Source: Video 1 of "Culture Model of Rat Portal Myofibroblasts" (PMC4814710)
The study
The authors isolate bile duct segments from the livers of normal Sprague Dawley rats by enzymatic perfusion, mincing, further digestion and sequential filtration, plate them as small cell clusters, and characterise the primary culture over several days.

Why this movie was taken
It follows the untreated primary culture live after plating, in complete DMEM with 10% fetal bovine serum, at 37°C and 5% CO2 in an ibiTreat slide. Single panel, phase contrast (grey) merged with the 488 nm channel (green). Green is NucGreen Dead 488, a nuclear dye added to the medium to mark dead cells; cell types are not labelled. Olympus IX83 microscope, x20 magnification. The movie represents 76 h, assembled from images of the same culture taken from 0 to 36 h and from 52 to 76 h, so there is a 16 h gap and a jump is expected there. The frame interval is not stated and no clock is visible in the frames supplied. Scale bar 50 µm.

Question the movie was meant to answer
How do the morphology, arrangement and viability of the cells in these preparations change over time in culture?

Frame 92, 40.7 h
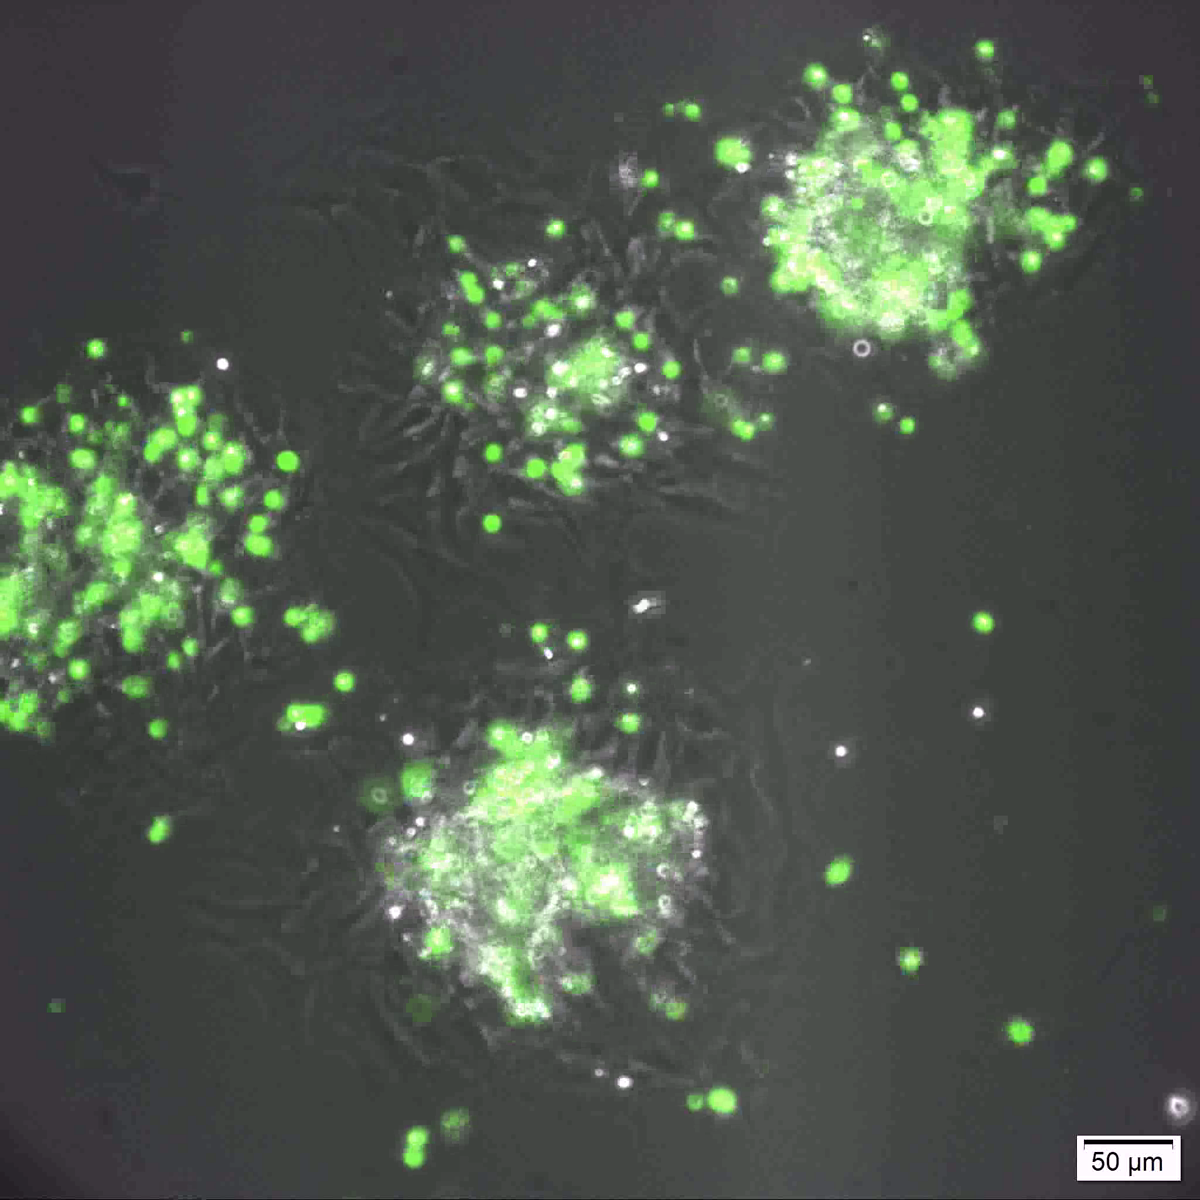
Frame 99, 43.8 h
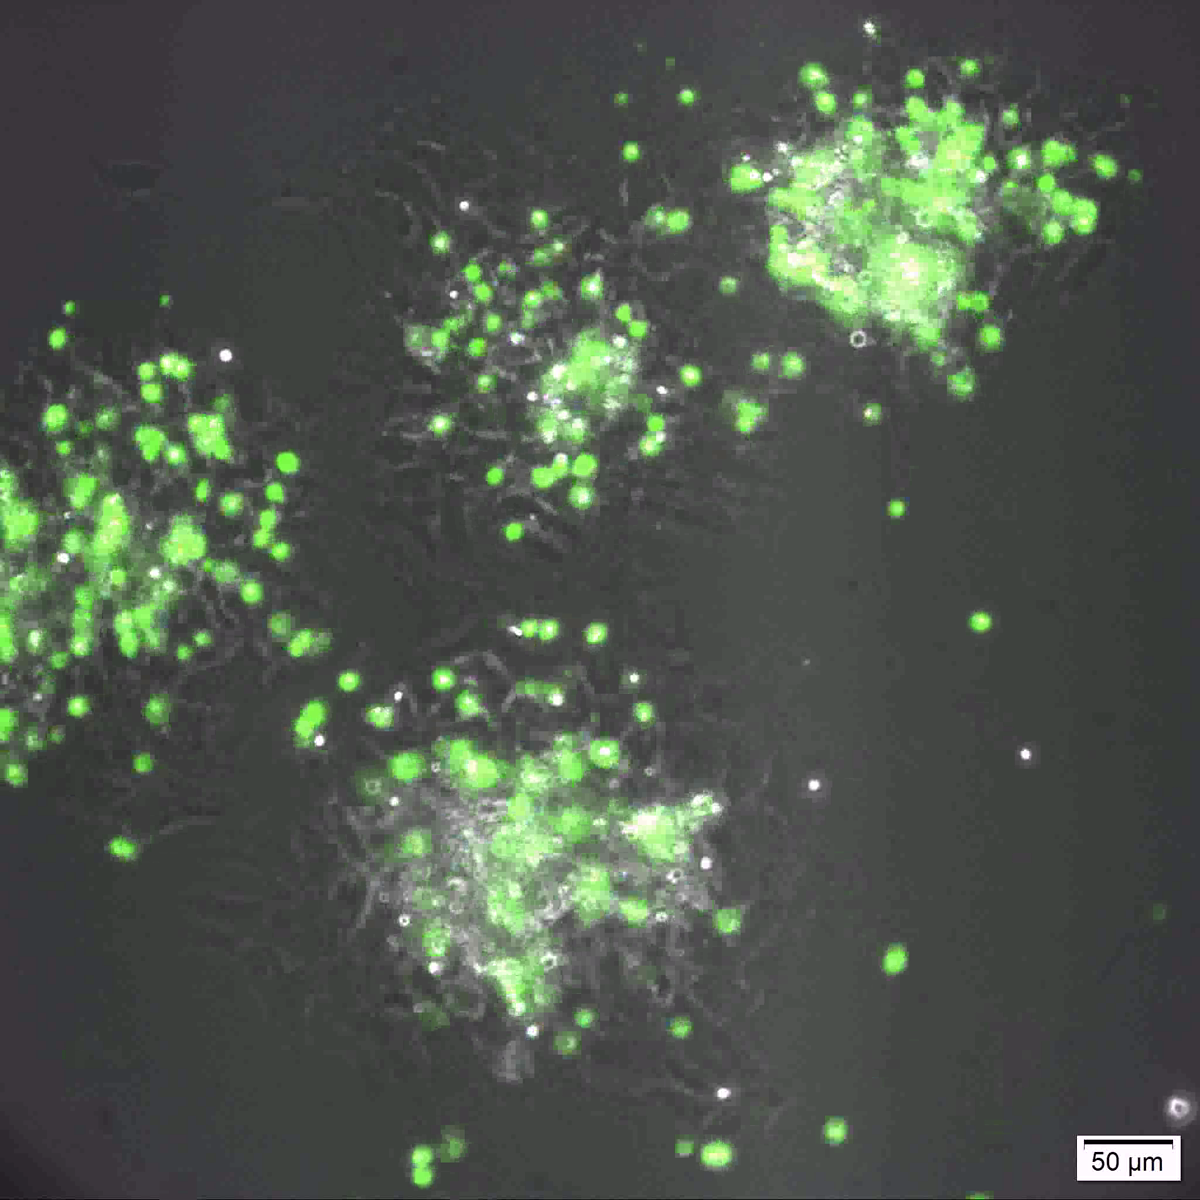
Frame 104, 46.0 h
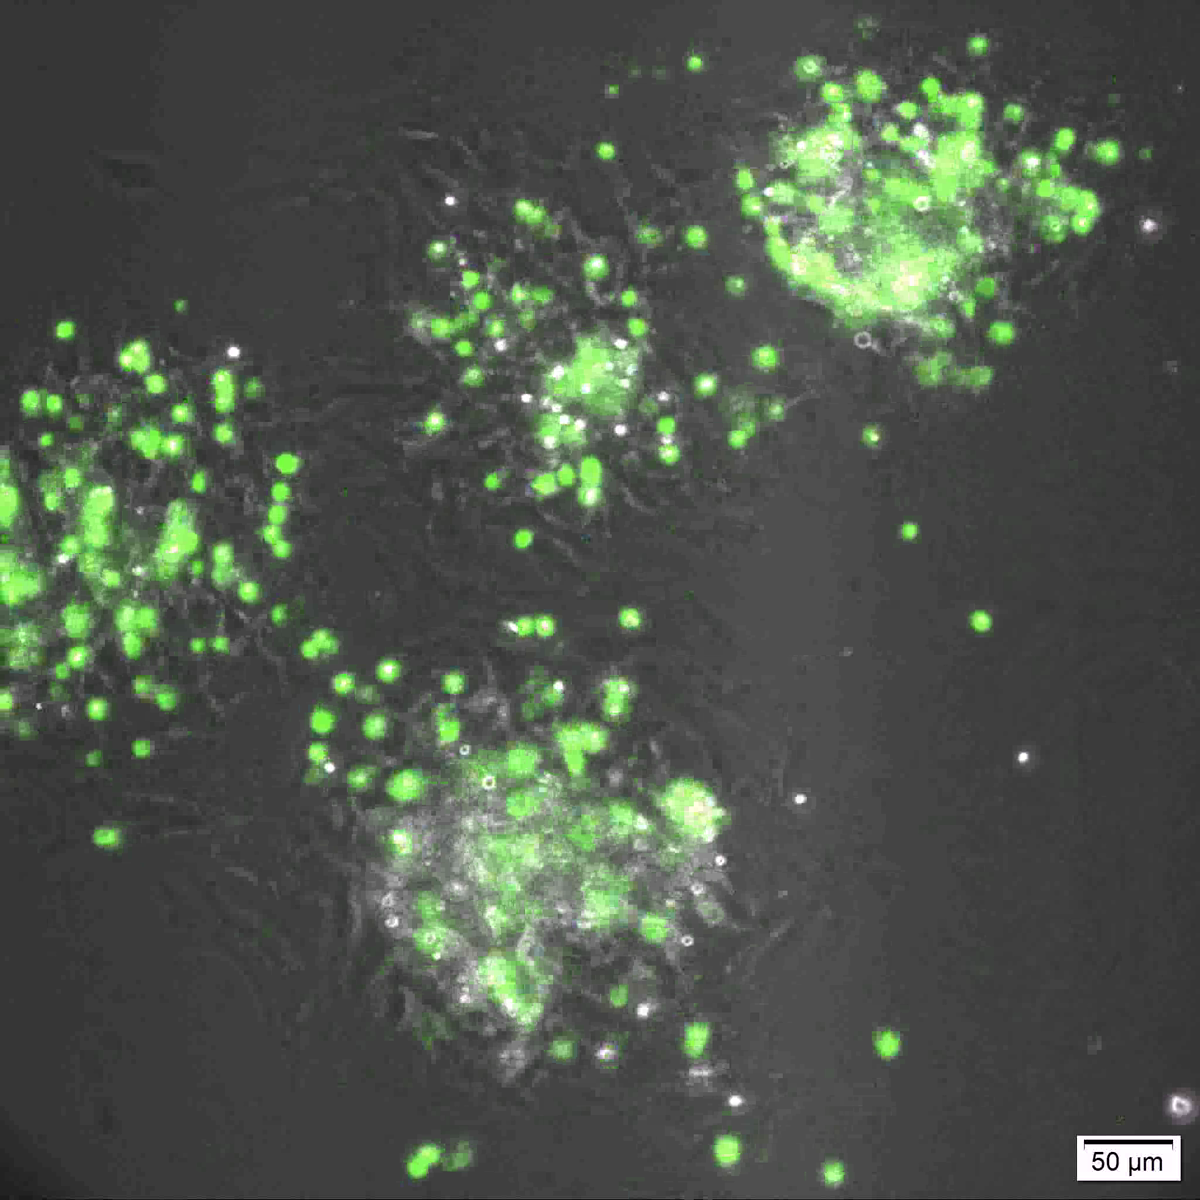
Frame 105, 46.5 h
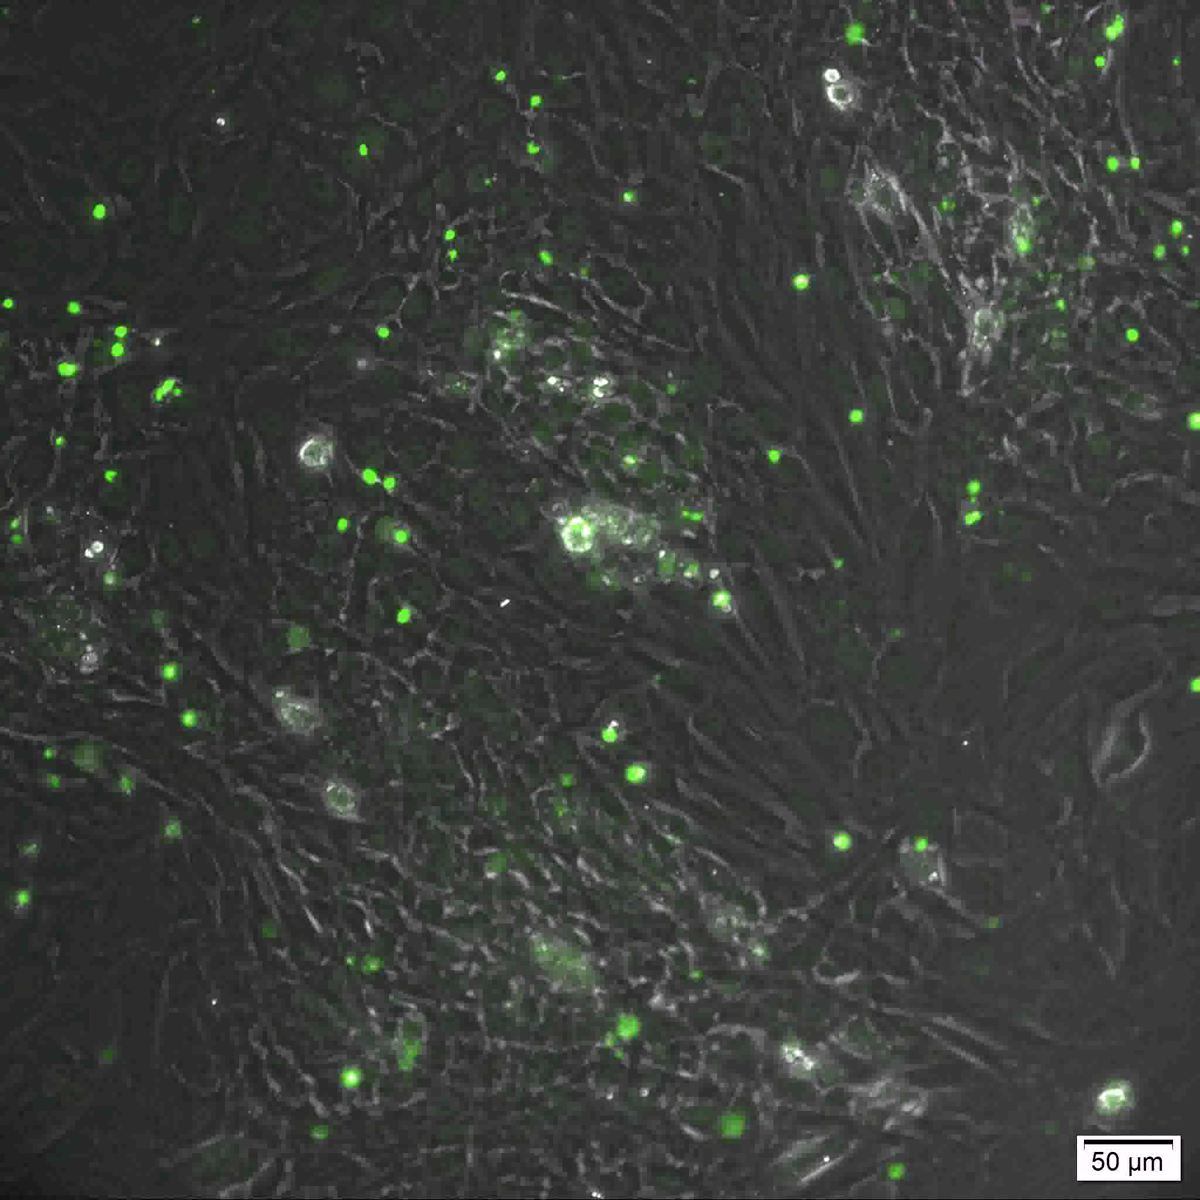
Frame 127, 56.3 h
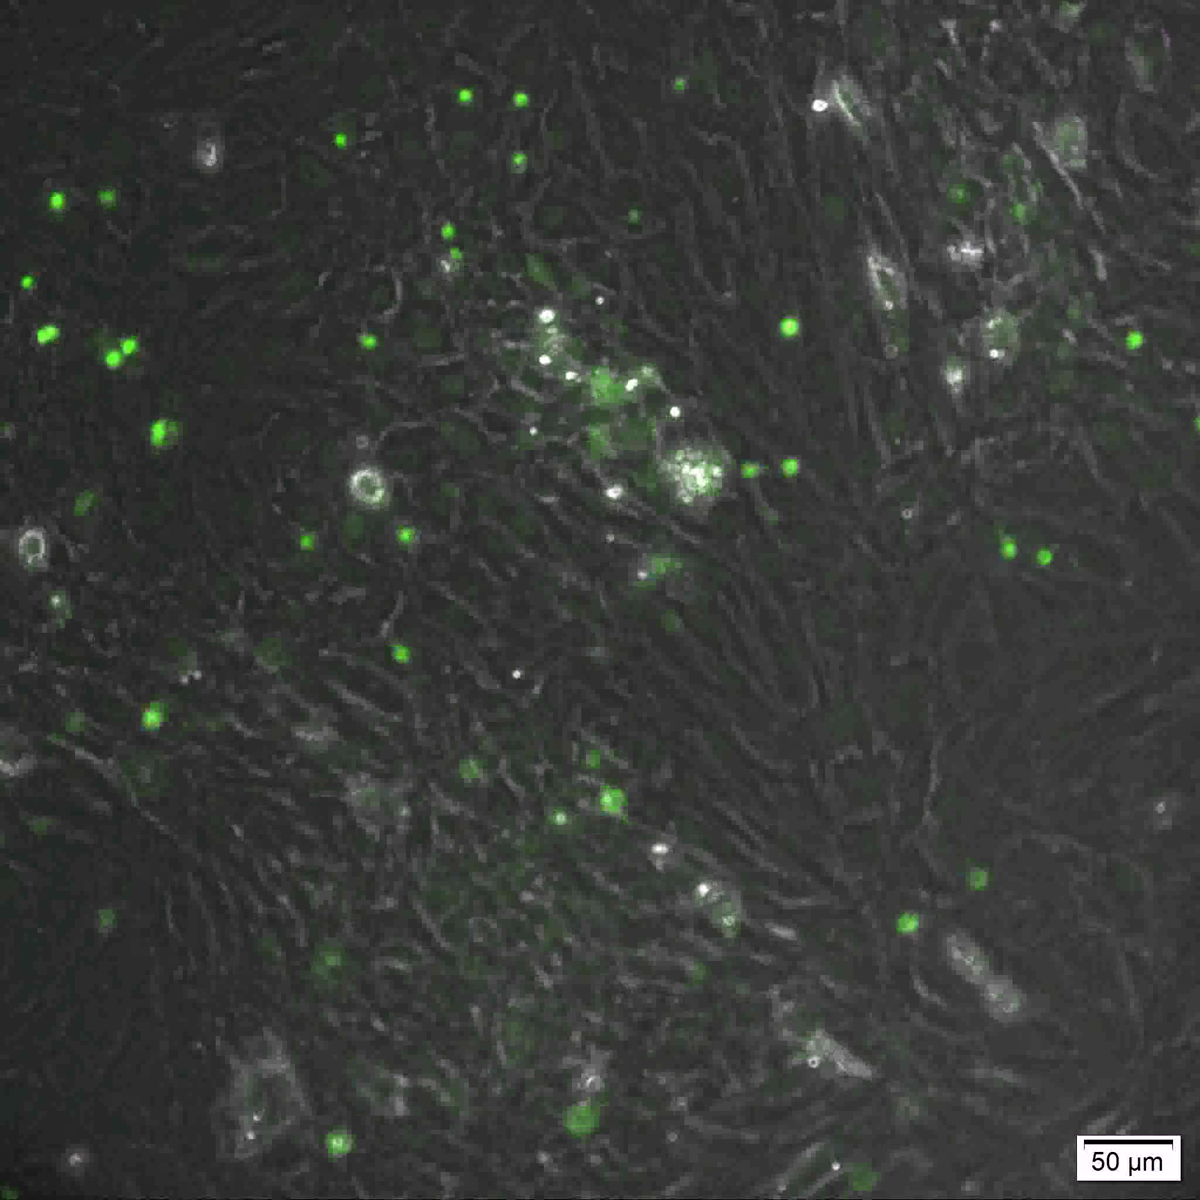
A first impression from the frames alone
A rounded, dye-excluding cell covers a pair of dead cells, and their label fades inside it. Seen: a large rounded cell meets a NucGreen-marked pair (about 48.3 h), the label then lies within its outline (49.6-51.9 h) and fades to background by about 55.4 h, while free marked bodies nearby stay bright. Known: non-professional phagocytes as well as macrophages can clear corpses, and digestion of engulfed DNA removes dye binding. Inference: this is engulfment and degradation within a few hours, so the culture clears its own dead and a falling dead-cell count does not measure viability. Overlap in projection remains possible, and the phagocyte's identity is unknown.

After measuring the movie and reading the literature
Roaming cell probably swallows two dead cells
In a rat bile duct culture, one live round cell moves onto a pair of dye-marked dead cells and carries their signal inside its outline while it fades over hours, as expected if it ate them, but a few dead cells elsewhere also faded with no such cell in view.

Bile duct clusters in this culture shed many dead epithelial cells while spindle-shaped cells spread. Does a living cell eat the dead?

What cannot be tested comes first. The movie has one focal plane and no membrane, lysosome or lineage marker, so engulfment, digestion and cell identity cannot be proved.

The reported event is there. Soon after the recording gap an unlabelled round cell moves onto a NucGreen-marked pair. Both labels become one mass at its inner edge, turn diffuse and vanish, and the cell goes on flattening and rounding. Its green integral falls from 653 (frame 112) to 219 (frame 124) and 93-125 (frames 138-142), against 19-85 in blank discs. Saturated phase halos hide green in some frames, but much of the fall occurs while the cell is flat and unsaturated. With the 16 h gap taken into account, contact is near 53 h and signal reaches a third about 4.4 h after its peak.

The first reader's refutation test was run on 40 bodies over 30 frames. Twenty-two kept at least half their label and two went to the edge. Of the other 16, two were covered or enclosed by a cell (the reported pair and a likely second case), two were ambiguous contacts (one examined), and seven were probable tracking breaks. One vanished abruptly, three faint ones were unresolved, and one faded gradually with no round cell in view. Another body broke up later without an obvious phagocyte, and in the second case the drop began before the enclosing outline was clear. So fading alone does not show uptake. Conversely, three contacts without uptake left the label intact, so mere overlap does not erase it.

I put engulfment with loss of label inside the cell at about 70% for this one pair. A carried-over liver macrophage is the likelier eater, since such cells live among liver fibroblastic cells and ingest particles avidly; that is inference. Fibroblasts and epithelial cells can also engulf corpses.

The wider claim, that the culture clears its own dead and the count therefore misleads, is untested: one clear and one likely event do not set its weight, and detachment and medium changes also remove cells.

The parts of the paper read, all four figures and the primer table do not report it. Macrophage clearance of nuclear-dye-labelled corpses is already on film in Drosophila. Only the setting is new.

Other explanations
1. Spontaneous disintegration or dye loss happening while a cell sits over the pair: about 14%. For: #33 and the (314, 1127) body; 3 unresolved faint bodies. Against: 22 of 40 kept label; two bodies of the same pair lost it together inside one cell.

2. Projection only, with corpses going out of focus or detaching: about 13%. For: no z; #1 disappears abruptly between f129 and f130; a body at (510, 94) dims and recovers. Against: the label is gathered and kept within the outline; 3 contacts left label intact; nothing reappears when the cell flattens.

3. Bleaching, gain, compression or saturation masking: about 3%. Masking exaggerates the loss at f108-110 and f120-130, but not at f113-119 or f136-142.

4. Within engulfment, a cholangiocyte or mesenchymal phagocyte instead of a macrophage: about 35% of the engulfment case. The paper reports occasional migrating cytokeratin-positive cells at day 3. #33 could be uptake by a flat fibroblast-like cell, which the movie cannot resolve.

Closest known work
Nearest: PMC7612538 (passages opened). Same: live tracking of motile macrophages taking up successive corpses, with DRAQ7-labelled (nuclear dye) necrotic corpses cleared in 30-60 min. Differs: Drosophila, identified macrophages, faster. What is left as new: only the setting, one clear and one likely example in a rat bile duct-derived culture.

PMC9775184 (passages opened): macrophages grow among mouse liver fibroblastic cells as small round or flat cells and ingest beads. Differs: mouse, beads.

PMC3743898 (passages opened): rat Kupffer cells from mixed liver culture; nearly all take up ink or beads within 4 h. Differs: not bile duct, no corpses.

PMC5712531 (passages opened): review; fibroblasts and epithelial cells engulf corpses too and can take hours to respond.

PMC6316463 (passages opened): macrophage and stellate-cell models engulf added hepatocyte apoptotic bodies; no time course of one corpse.

Search listings only, not opened: PMC9312505, PMC10049507.

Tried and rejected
First spot tracker: its track ends were mostly linking failures, so it was replaced by one-to-one tracking from f107. The 20-frame ratios of 23 persistent tracks (median 0.94, minimum 0.45) are selected for survival and are not used as the main control. The fall in detected maxima from 64 at f105 to about 28 by f128 is not taken as clearance. The dimming at (510, 94) was considered as an uptake and rejected because it recovered. #8 was considered as a third uptake and left ambiguous because of masking. #35, beside the green-laden cell, was left unassigned.

